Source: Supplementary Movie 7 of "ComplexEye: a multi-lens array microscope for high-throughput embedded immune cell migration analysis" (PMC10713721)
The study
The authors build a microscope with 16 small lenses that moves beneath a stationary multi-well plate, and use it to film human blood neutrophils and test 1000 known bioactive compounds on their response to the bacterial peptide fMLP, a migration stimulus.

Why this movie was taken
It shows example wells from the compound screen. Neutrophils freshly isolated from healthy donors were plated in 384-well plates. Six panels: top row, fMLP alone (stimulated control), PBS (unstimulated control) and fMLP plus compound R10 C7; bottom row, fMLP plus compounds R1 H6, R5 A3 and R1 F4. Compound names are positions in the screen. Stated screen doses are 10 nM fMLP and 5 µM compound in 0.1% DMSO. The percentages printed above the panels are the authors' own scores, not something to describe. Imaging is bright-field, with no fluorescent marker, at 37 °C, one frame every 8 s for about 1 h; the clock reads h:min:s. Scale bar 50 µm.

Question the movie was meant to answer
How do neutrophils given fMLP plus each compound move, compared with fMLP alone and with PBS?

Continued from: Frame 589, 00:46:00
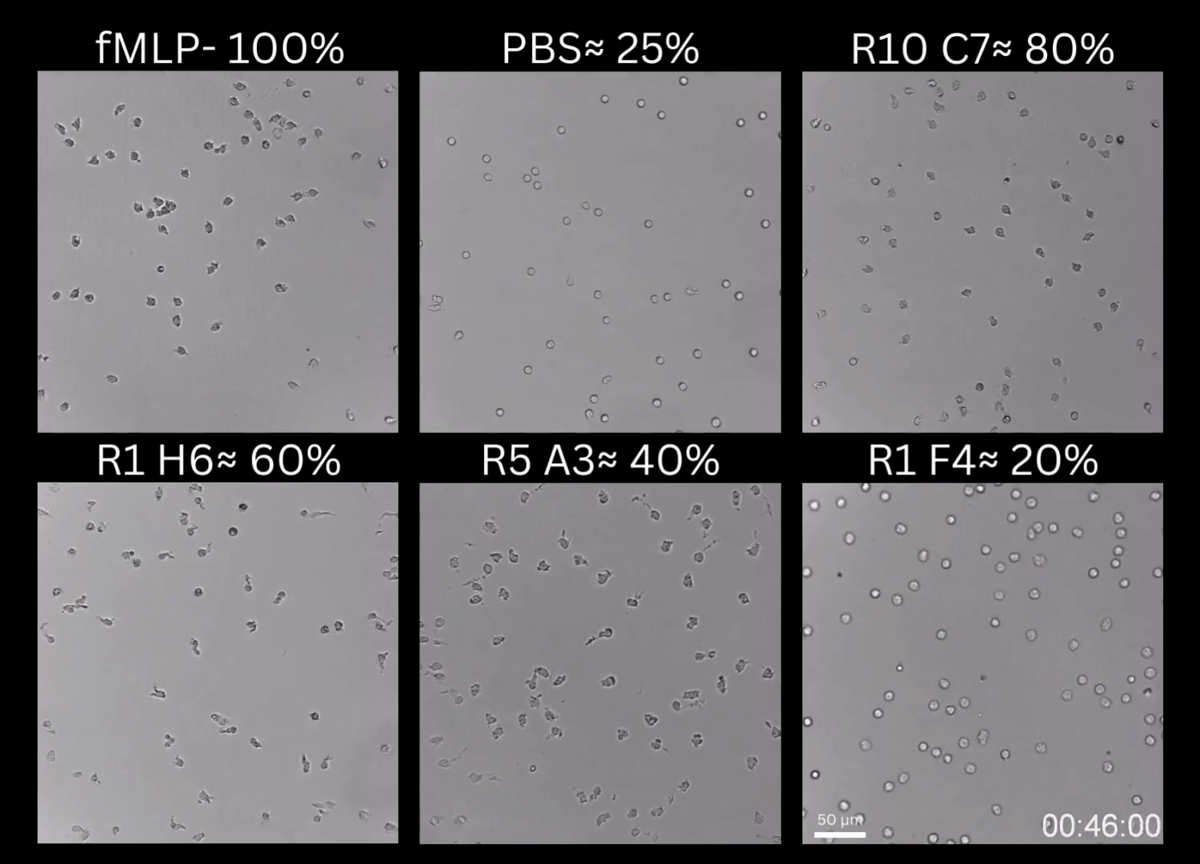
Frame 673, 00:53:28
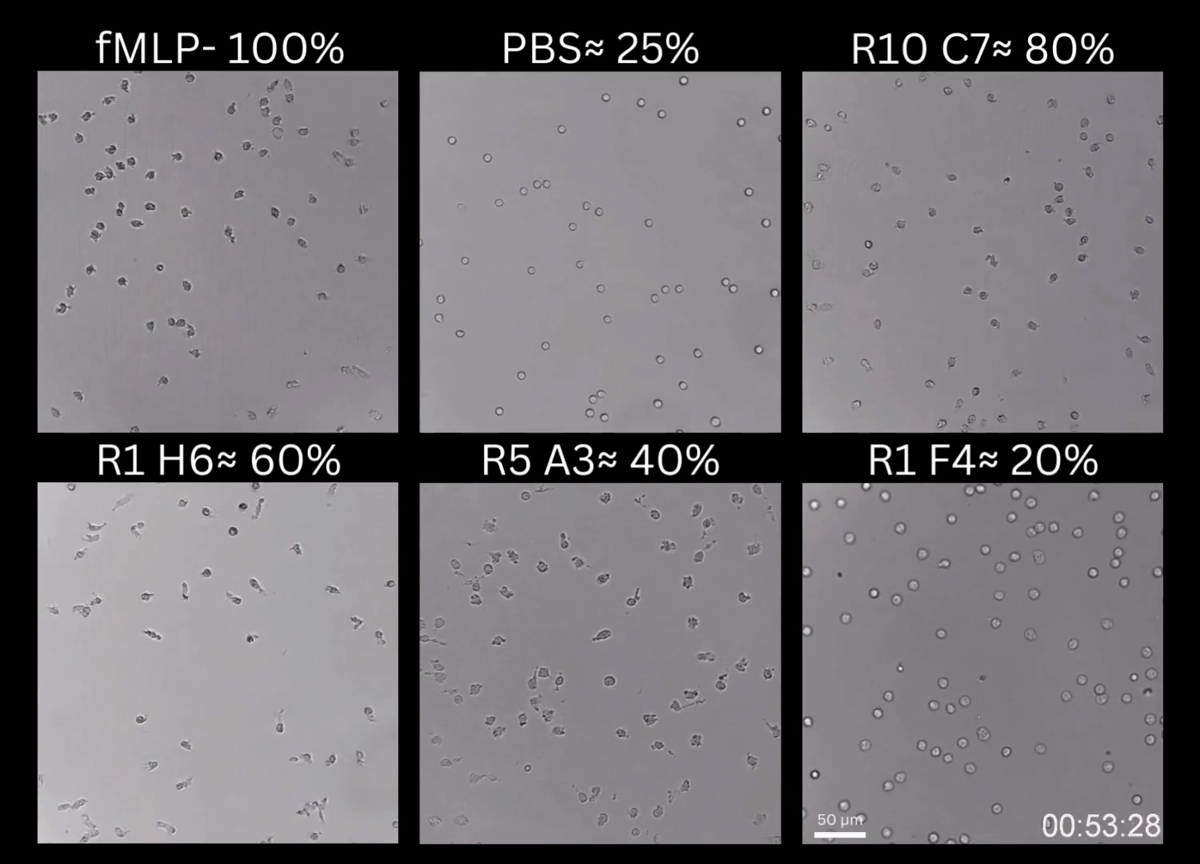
The R5 A3 neutrophils remain almost arrested, as they have been since about 30 min. Over these seven minutes roughly one cell in twenty moves more than 6 µm in any two, whereas early in the movie their groupings broke up. Outlines stay spiky or lobed, so the cortex is still active, unlike in the rounder R1 F4 cells, which also hold their places. Many tails are now beaded strands, some no longer visibly joined to a body. A tether cannot be what stops those cells, so weak front drive is the likelier cause, though slow compound action or cell fatigue is possible.

Unstimulated PBS cells quieten too. The irregular pair near one edge and other flattened cells become round, and only a few shift sites, suggesting that spontaneous actin protrusion is transient without fMLP.

By contrast, fMLP cells keep crawling: their tight group left of centre loosens within a couple of minutes, favouring crossing paths over lasting attraction. R10 C7 cells also relocate while staying short. R1 H6 cells scatter, several drawn out or flattened, around the same two dense, parked cells.

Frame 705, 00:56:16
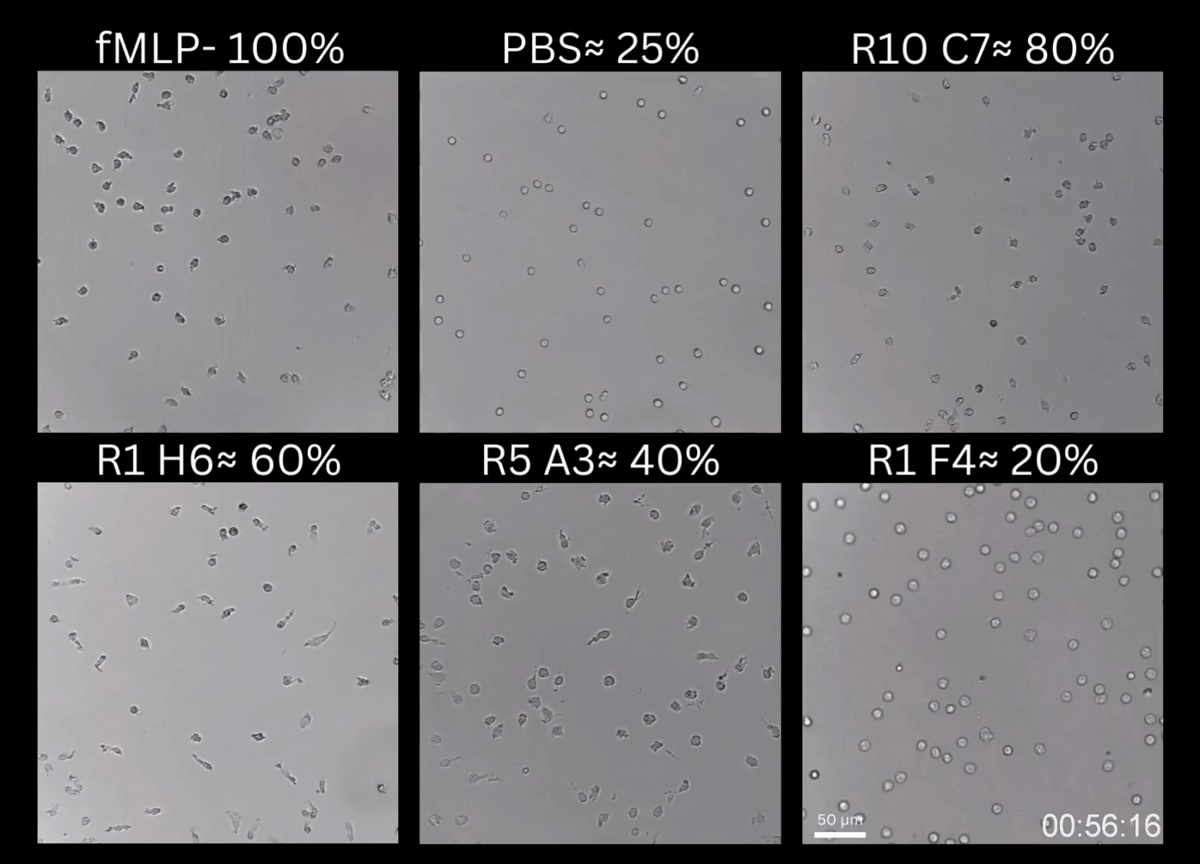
The R1 F4 neutrophils have settled into a state close to rest. Nearly every cell holds its site for almost three minutes, and most are now round and smooth; only an occasional one, such as a persistently lobed cell in the lower half of the well, is still irregular. My picture of protrusion without traction therefore fits the earlier minutes better. Now the drive to protrude itself seems weak, as if polarity signalling or actin growth were suppressed, though poor adhesion could contribute.

R5 A3 cells are just as immobile but keep tails and drawn-out bodies. A few spiky outlines become smoother without any travel, so reduced protrusion does not free them.

R1 H6 cells still travel and stretch: a long, tapered cell appears right of centre, while the two dense cells stay parked. In fMLP, the small row in the lower half disperses as cells keep crawling, though the same round cell remains unresponsive. R10 C7 cells also relocate. PBS cells mostly stay round and still.

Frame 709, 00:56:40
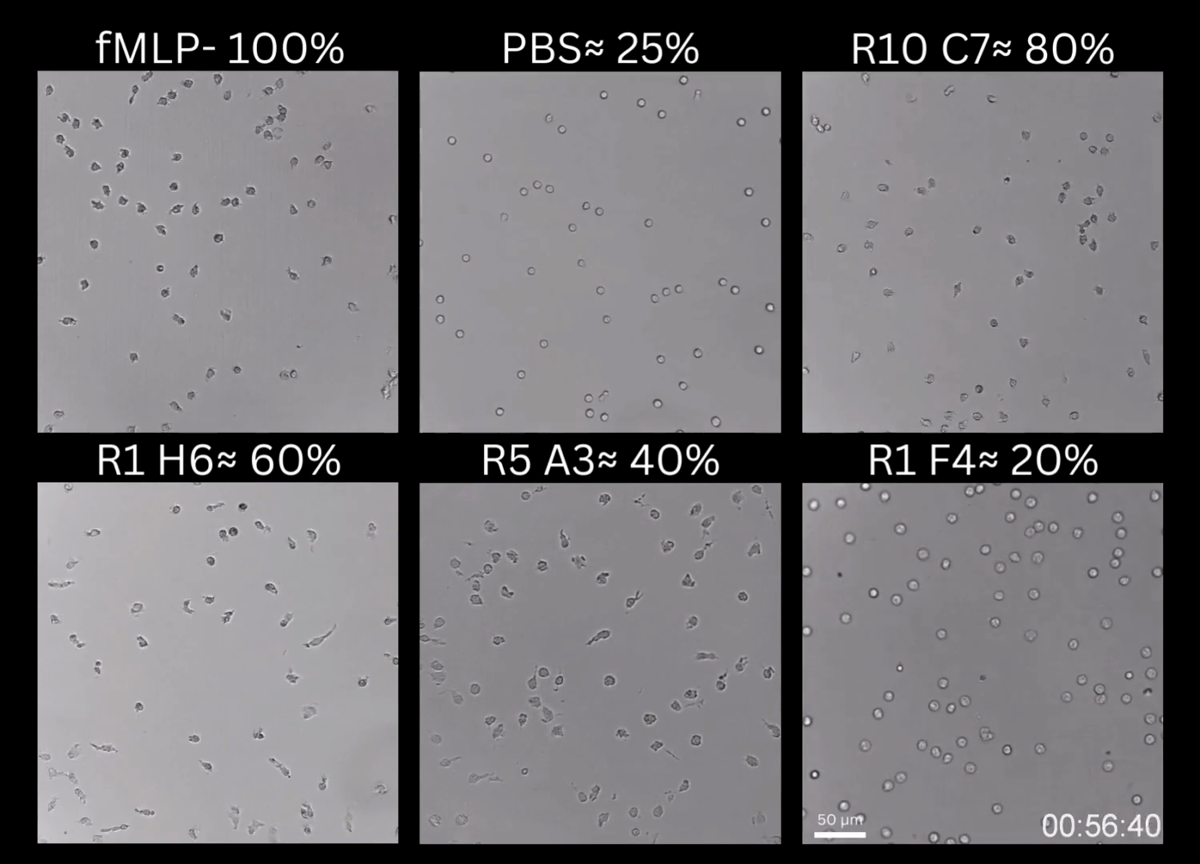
The R1 H6 neutrophils show that front and rear can fall in or out of step from cell to cell. In the lower half of the well, an elongated cell shortens into a compact body near its lower end within 24 s, consistent with its rear pulling in, probably by myosin contraction once adhesion gives way. The long, tapered cell right of centre does the opposite: its body narrows and its tail thins while it scarcely advances, as expected if a held rear is being stretched. A spiky neighbour rounds up without moving, and a pale one spreads more broadly, so contraction and actin-driven spreading both still operate. Slow, variable rear release therefore remains the best reading.

fMLP cells crawl by up to about a body length in mixed directions, around the same unresponsive round cell, and R10 C7 cells do much the same. R5 A3 cells keep their tails and sites, while PBS and R1 F4 cells stay round and almost motionless, too briefly to add to the earlier picture.

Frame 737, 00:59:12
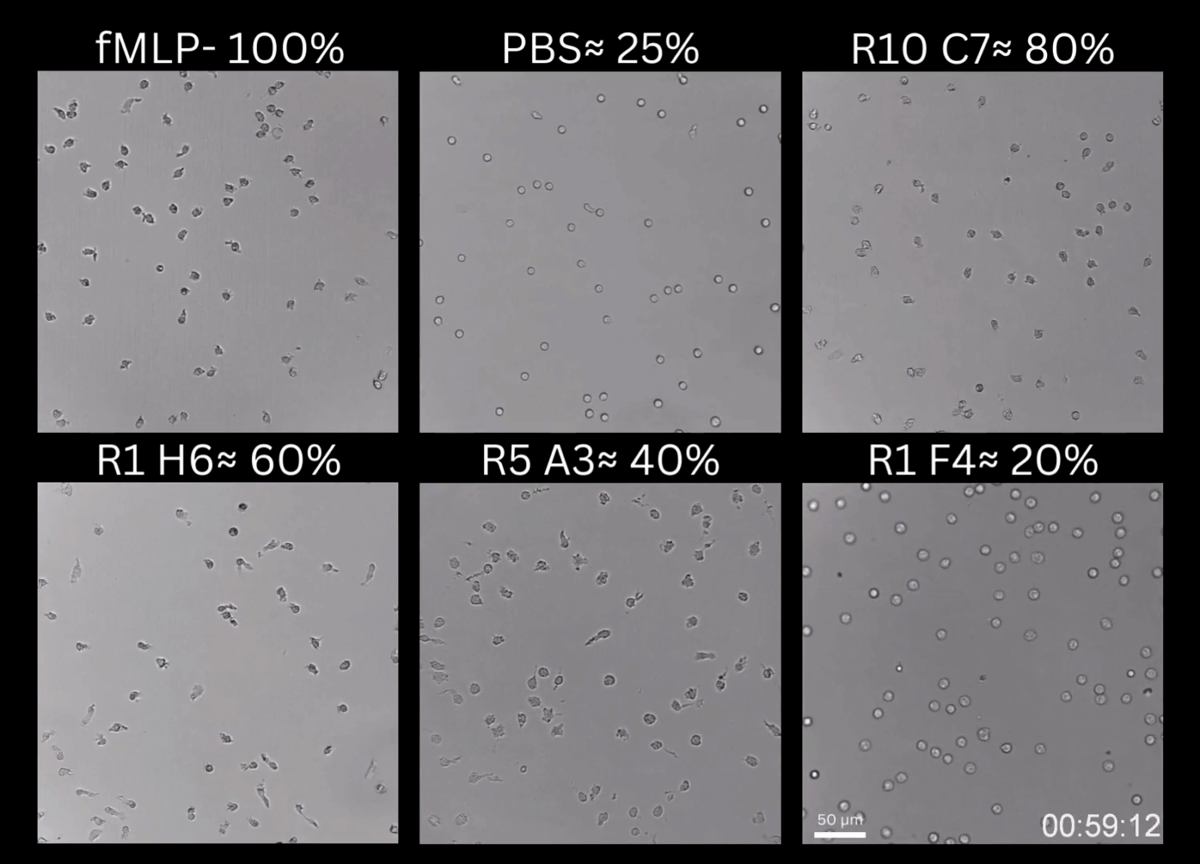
The R1 H6 neutrophils complete another stretch-and-release. The long, tapered cell right of centre stays drawn out for about 40 s, then shortens over roughly the next 20 s, and by about a minute no long body remains there. Its held rear probably let go or contracted, so release is delayed but still works. Meanwhile, other cells gather into a small group near the middle, and the two dense cells stay parked.

fMLP cells relocate in several directions around the same unresponsive round cell, and R10 C7 cells rearrange while staying short, so both still couple front and rear. R5 A3 cells hold their sites, several beside beaded tail remnants, and R1 F4 cells stay round and in place. In PBS, a few cells stretch or flatten, so spontaneous activity has not ended.

fMLP cells show no further change after about 57:50, and R1 H6 and R10 C7 cells none after about 58:16, while R1 F4 cells still flicker to the end. Cells stopping so abruptly, at a different time in each well, suggests that each panel holds its last image rather than arrest.

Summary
Neutrophils crawl by coupling an actin-driven front to a rear that must contract and detach. fMLP is known to drive this through FPR1. Cells given fMLP alone were already angular at 00:00:00 and kept crawling, short-bodied and without a shared heading, to about 58 min, some two in three moving more than 6 µm in any two minutes; loose groups formed and dissolved. About a third of PBS cells crawled spontaneously in the first 15 min, but hardly any by 50 min, and most became round. R10 C7 cells began no more mobile than PBS cells and sped up steadily, approaching fMLP cells from about 38 min. R1 H6 cells kept travelling throughout, but many stretched, trailed tails and then shortened, so rear release was probably slow yet possible. R5 A3 cells travelled almost like fMLP cells for 15 min while gaining tails, slowed between 17 and 30 min and were nearly arrested afterwards. R1 F4 cells began as a mixture of round and misshapen cells, rippled in place, then became mostly round. Each well ends on a held image, at slightly different times.

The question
Partly answered. Tracking this one well per condition shows that movement depends on time as well as compound. R1 F4 cells travel less than PBS cells from the start; R5 A3 cells go from near fMLP mobility to near zero; R10 C7 cells do the reverse; R1 H6 cells move steadily, at or above R10 C7 for most of the hour, with poorly coupled fronts and rears. An hour-long average would hide these opposite trends. Comparing 00:07:44, 00:20:56, 00:33:20 and 00:53:28 shows this best. Small differences, such as late R10 C7 against fMLP or R1 H6, need replicate wells. The movie cannot identify targets or separate specific inhibition from toxicity.

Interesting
1. R5 A3 cells stop travelling while keeping tails and spiky outlines. Failed rear release could explain the slowing, but tails later shorten, bead or come away from the body without restoring travel, so weak fronts probably contribute. I am confident of the slowing and unsure of its cause. Image myosin light-chain phosphorylation, integrins and F-actin, and try low-adhesion surfaces.

2. R10 C7 cells are polarised at clock zero yet mostly parked, then mobile cells double from about three in ten to three in five. The compound may lose activity, or signalling may adapt around it. The acceleration is clear in this well; the cause is a guess. Add fresh compound at 30 min, and vary the pre-incubation time.

3. R1 F4 cells start partly misshapen and later round up. PBS cells also round up within the hour, so R1 F4 cells may be losing activity caused by isolation or plating while the compound blocks the fMLP response; alternatively, they may be failing. The rounding is clear; the mechanism is a guess. Measure calcium and Akt phosphorylation, add viability dye, and wash the compound out.

